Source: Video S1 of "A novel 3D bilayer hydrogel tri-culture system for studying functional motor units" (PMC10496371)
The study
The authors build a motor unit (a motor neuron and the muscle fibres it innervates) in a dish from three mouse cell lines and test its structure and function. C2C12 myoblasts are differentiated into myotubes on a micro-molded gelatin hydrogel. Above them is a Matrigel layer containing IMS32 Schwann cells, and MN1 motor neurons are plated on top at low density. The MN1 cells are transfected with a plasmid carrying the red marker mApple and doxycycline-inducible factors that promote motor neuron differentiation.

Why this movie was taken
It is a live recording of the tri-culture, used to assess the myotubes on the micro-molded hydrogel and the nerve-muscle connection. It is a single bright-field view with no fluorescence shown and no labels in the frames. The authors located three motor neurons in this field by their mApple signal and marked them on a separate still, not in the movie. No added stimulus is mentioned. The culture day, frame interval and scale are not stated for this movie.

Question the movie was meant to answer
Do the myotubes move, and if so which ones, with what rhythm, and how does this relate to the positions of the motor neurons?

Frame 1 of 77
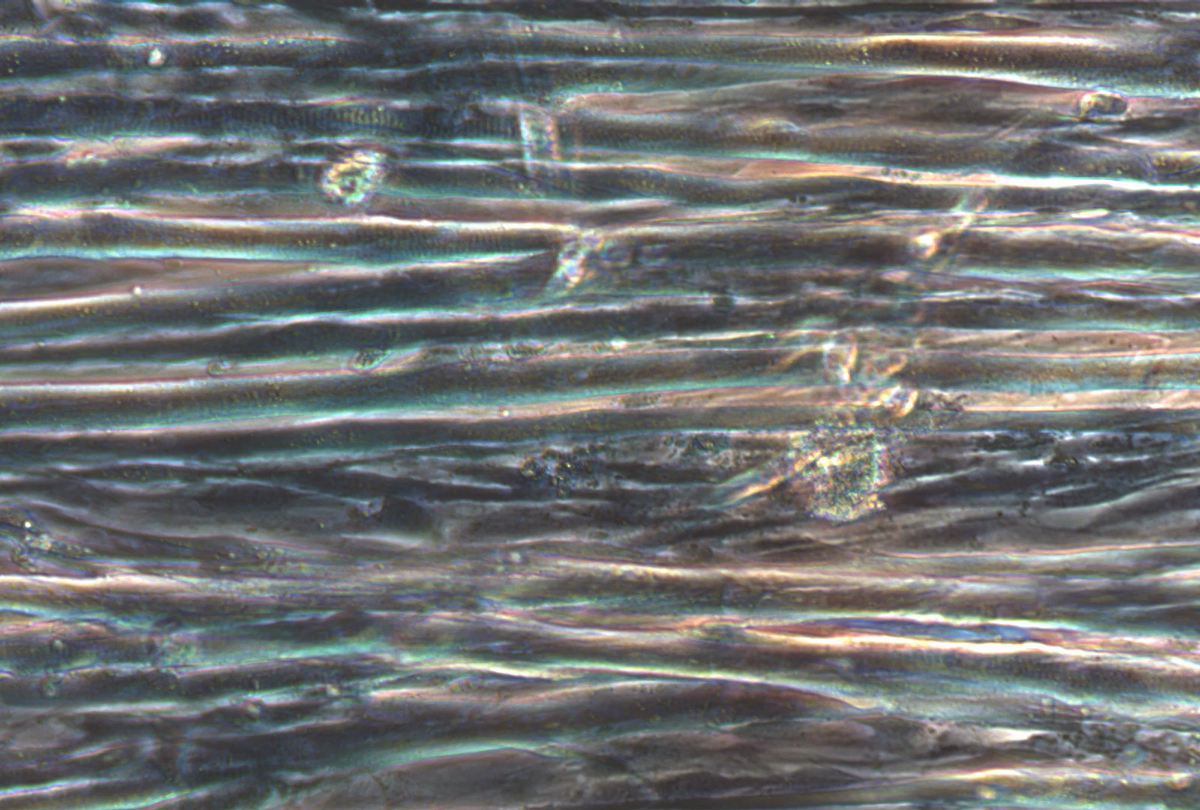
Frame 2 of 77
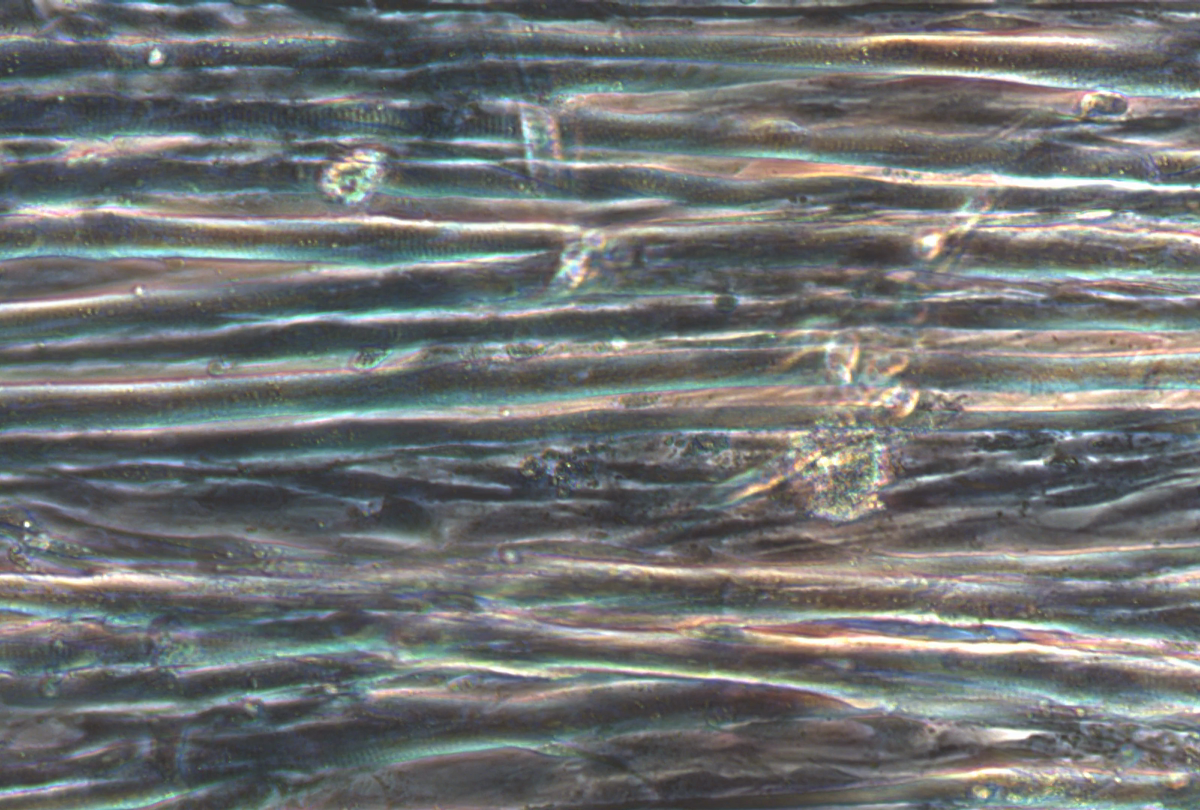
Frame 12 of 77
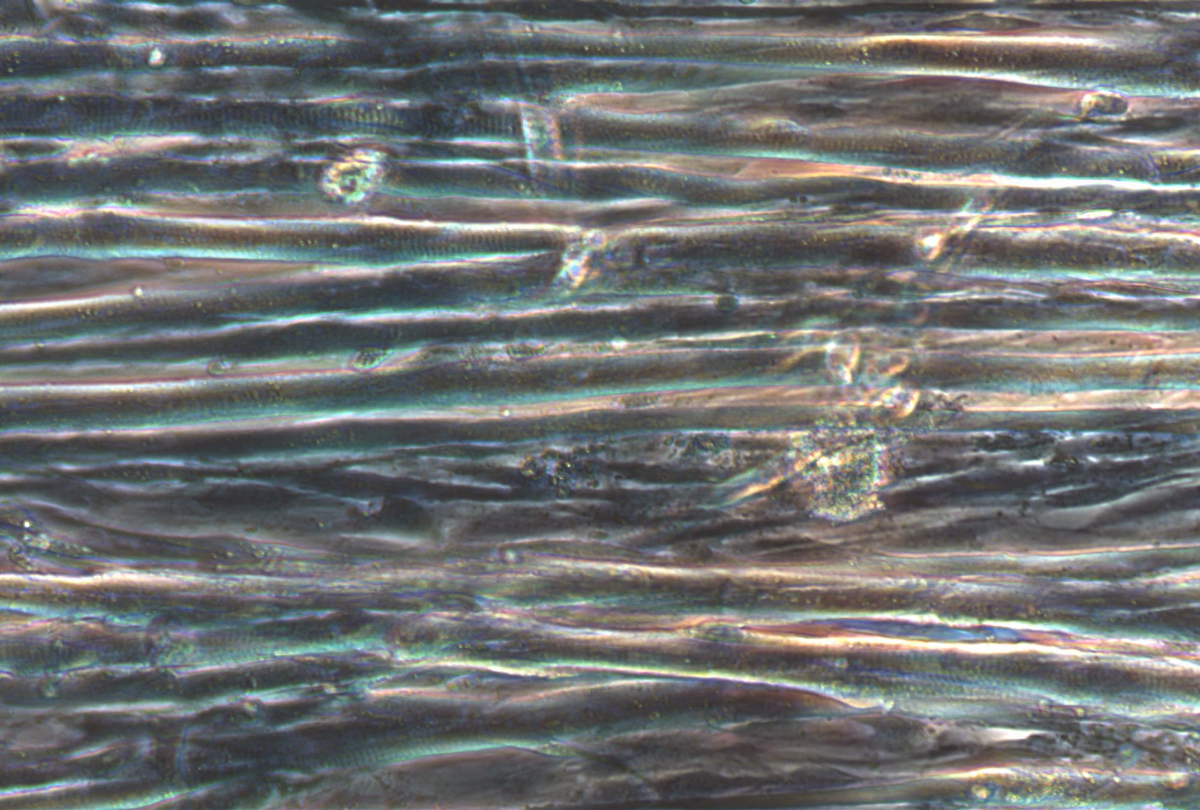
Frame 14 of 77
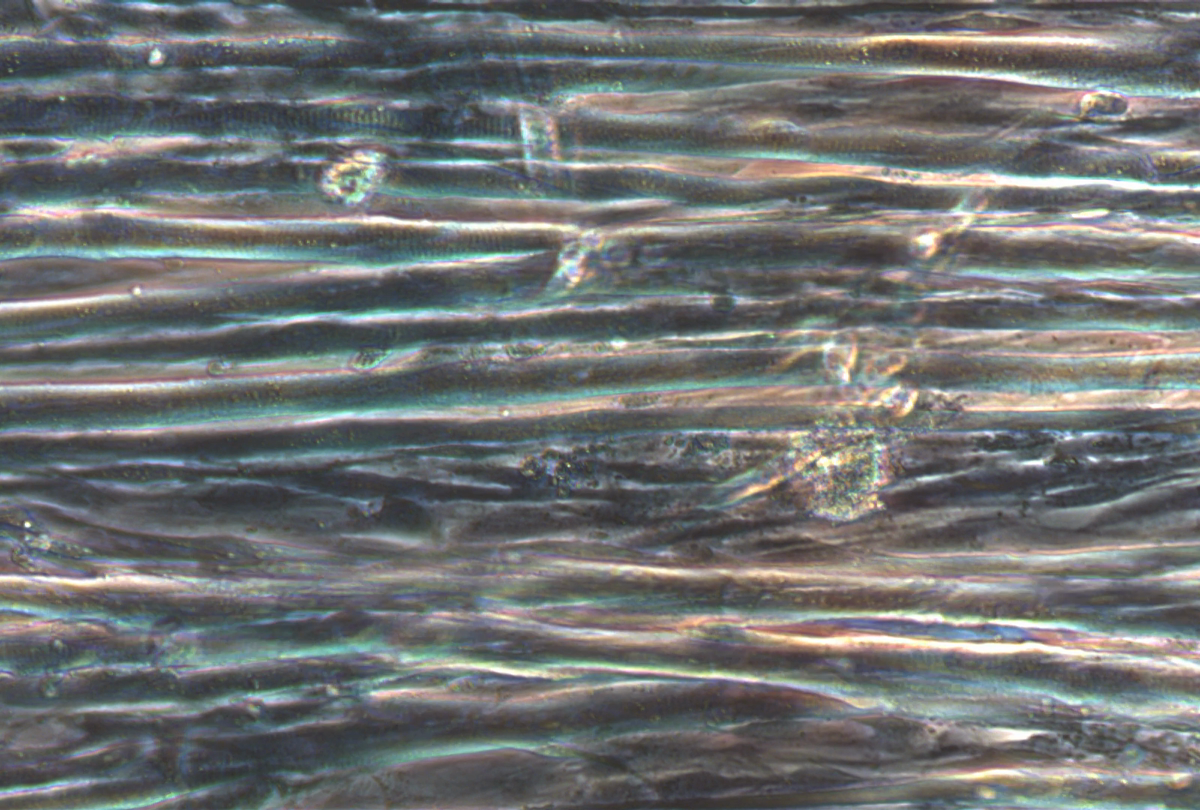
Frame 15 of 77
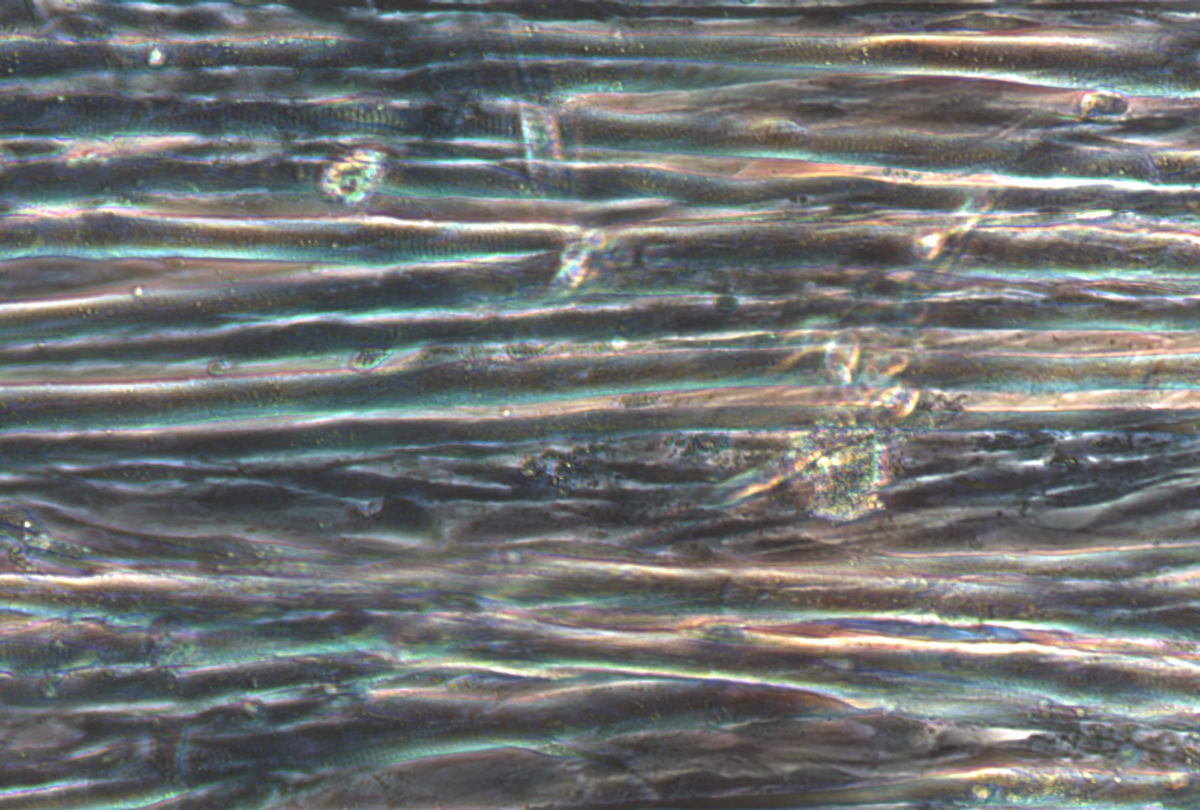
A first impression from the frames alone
The 'irregular' shared twitches may be decelerating trains, each restarted by a close pair. Onset or mid-event frames in the notes are about 1, 4.5, 8.5, 14, 19.5, 26, 28, 31.5, 35, 40, 46 (to 49), 55.5, 63.5 and 73. The gaps are about 3.5, 4, 5.5, 5.5, 6.5, then abruptly 2, then 3.5, 3.5, 5, 6. If frames 46-49 hold two overlapping activations, the next gaps are about 2-3, 7, 8 and 9.5. The gaps therefore tend to lengthen and then reset at a doublet, which random timing does not predict. Spike-frequency adaptation and initial doublets are established motor neuron behaviour. Slow inactivation or calcium-dependent potassium current in muscle membrane could do the same. That the pattern comes from a common adapting trigger is inference. The events are few, timing is good to about half a frame, and the pattern was noticed after the fact.

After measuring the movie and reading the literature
Muscle-fibre twitch gaps lengthen, with one clear reset
In one short movie, cultured muscle fibres twitch together at gaps that tend to lengthen, with two close pairs of twitches, but only one of the two pairs restored short gaps and only that pair was shared by all the fibres, so a single adapting trigger is not shown.

Needed tests that cannot be run here are longer recordings, neuron recording and receptor block. The test that can be run for "each restarted by a close pair" came out split: 1 of 2 pairs was followed by a return to short gaps (6.6 to 3.4 frames), while the other was followed by a longer gap (6.4 to 7.1).

The event times themselves are sound. A cell riding on the upper fibres gives 15 activations and 14 gaps: 3.5, 3.75, 5.75, 5.5, 6.6, then 2.1, 3.4, 3.3, 5.1, 6.4, then 2.0, 7.1, 8.1, 9.4 frames; a second cell agrees. The broad movement at frames 46-49 is two upper-group activations. A fast lower fibre beats 24 times at a steady 3.27 frames, so faulty frame timing does not explain the irregularity.

Is the order of gaps unusual? Two of 13 steps fall by more than 0.3 frame, both at the pairs (P = 0.0003 by shuffling; 0.0015 with linear trend kept). Yet four steps fall at all, the overall trend and lag-1 correlation are not significant, and a slow trend with modestly variable gaps gives P = 0.03. Non-pair gaps also rise across the whole movie (P = 0.03). The pattern was chosen after the data were seen.

Is the trigger shared? For the first pair, yes. At the second pair the upper group moves at about 0.7 of normal while most of the bottom band moves at about 0.05-0.12. Bottom fibres therefore show one reset. A third fibre group is strongly active in three events: the second twitch of both pairs, and once without a pair. It may start the extra twitch or follow it; this is unknown. Chance inclusion of both pair-twitches in three random events is 0.029, also post hoc.

A motor neuron doublet is not established. True doublets are 2.5-20 ms apart and usually followed by a long interval. These pairs are about one twitch apart; the first is followed by a short gap, the second by a long one. The frame interval is unknown.

Of one testable other movie, none repeats the pattern: Video S2 slows over 8 gaps, with no pair or reset. 

The paper reports synchronized slow and two fast myotubes here, but none of its five main figures plots this movie, and no serial analysis was found. The neuron still could not be displayed. The nearest opened paper, PMC7599749, reports irregular contractions and frequencies. What remains new is the gap order in one record; its cause cannot be told.

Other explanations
1. Gradual slowing plus variable gaps and two chance short ones. For: non-pair gaps rise (P = 0.03); only P = 0.03 against this at CV 0.2; no significant lag-1 correlation; second pair does not restore pace. Against: P = 0.007 and 0.002 at CV 0.3 and 0.45; no within-train fall above 0.3 frame (P = 0.0014 with trend kept). Likelihood about 0.4. 
2. A second source, linked to the third fibre group, adds an extra activation. For: third group active at the second twitch of 2 of 2 pairs; drawing 3 of 15 events at random includes both with P = 0.029 (post hoc); the second pair skips the bottom fibres. Against: it is also active once without a pair; it moves in opposite vertical directions at 28/73 and 48, so it may be more than one fibre; upper-group site lags vary only by about 0.1-0.3 frame and show no change at the pairs; it may be a follower. About 0.3. 
3. Motor neuron doublet with adaptation. For: three neurons lie in this field, per the paper. Against: the pair gap is about one twitch long, 0.6 of the shortest ordinary gap; true doublets are 2.5-20 ms, usually followed by a prolonged interval. Frame interval is unknown, so absolute time cannot exclude it, and the second pair was followed by a long gap (7.1), as a doublet would be. About 0.15. 
4. Muscle-membrane adaptation: cannot be separated from 3 in this movie. 
5. Dropped or spliced frames: rejected by the steady fast fibre. 
6. Passive pull: possible for parts of the lower field, but it would not set the timing; a quiet strip at y 400-530 lies between the groups. 
Rivals overlap; likelihoods are not exclusive.

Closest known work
Nearest: PMC7599749, opened, passages read. Same: spontaneous myotube contractions in nerve-muscle co-culture, with arrhythmic contractions in poorer cultures and irregular spasms during recovery from tubocurarine; contractions stopped by receptor block. Differs: mean frequency only in the passages read. What is left as new is the serial order of gaps in one 15-event record, with one clear reset. 
PMC10496371, source, passages and all main figures: reports synchronized slow and fast myotubes in this field, no gap series. 
PMC3660662, opened, passages read: human motoneuron doublets of 2.5-20 ms usually followed by a prolonged interval; differs in measure (spikes) and, for the first pair here, in sequel. 
PMC4038781, opened, passages read: doublets, triplets and afterhyperpolarization in human motoneurons; spikes, not twitches. 
PMC4273590, search opening only: denervated muscle fibrillates through spontaneous sodium-channel activity, a possible muscle source. 
PMC7064368, search opening only: neuron-muscle bioactuators with electrode arrays; not compared.

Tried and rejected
Duplicate or spliced frames and irregular frame timing: rejected. One event in 46-49 for the upper group: rejected; three events no better than two. Phase locking to the fast beat: none. Second pair shared by all fibres: rejected. Reset after every pair: rejected, 1 of 2. Single motor neuron doublet as a settled cause: not supported. Video S2 replication: slowing only. First fit script gave no output and was rerun. In a check the bottom-site fits were forced to place an event near 47.4; it came out small (amplitudes 0.15-0.37) and early, so it was not counted as a twitch. Searches for serial-interval work in cultured myotubes found none, but they match titles and abstracts only.

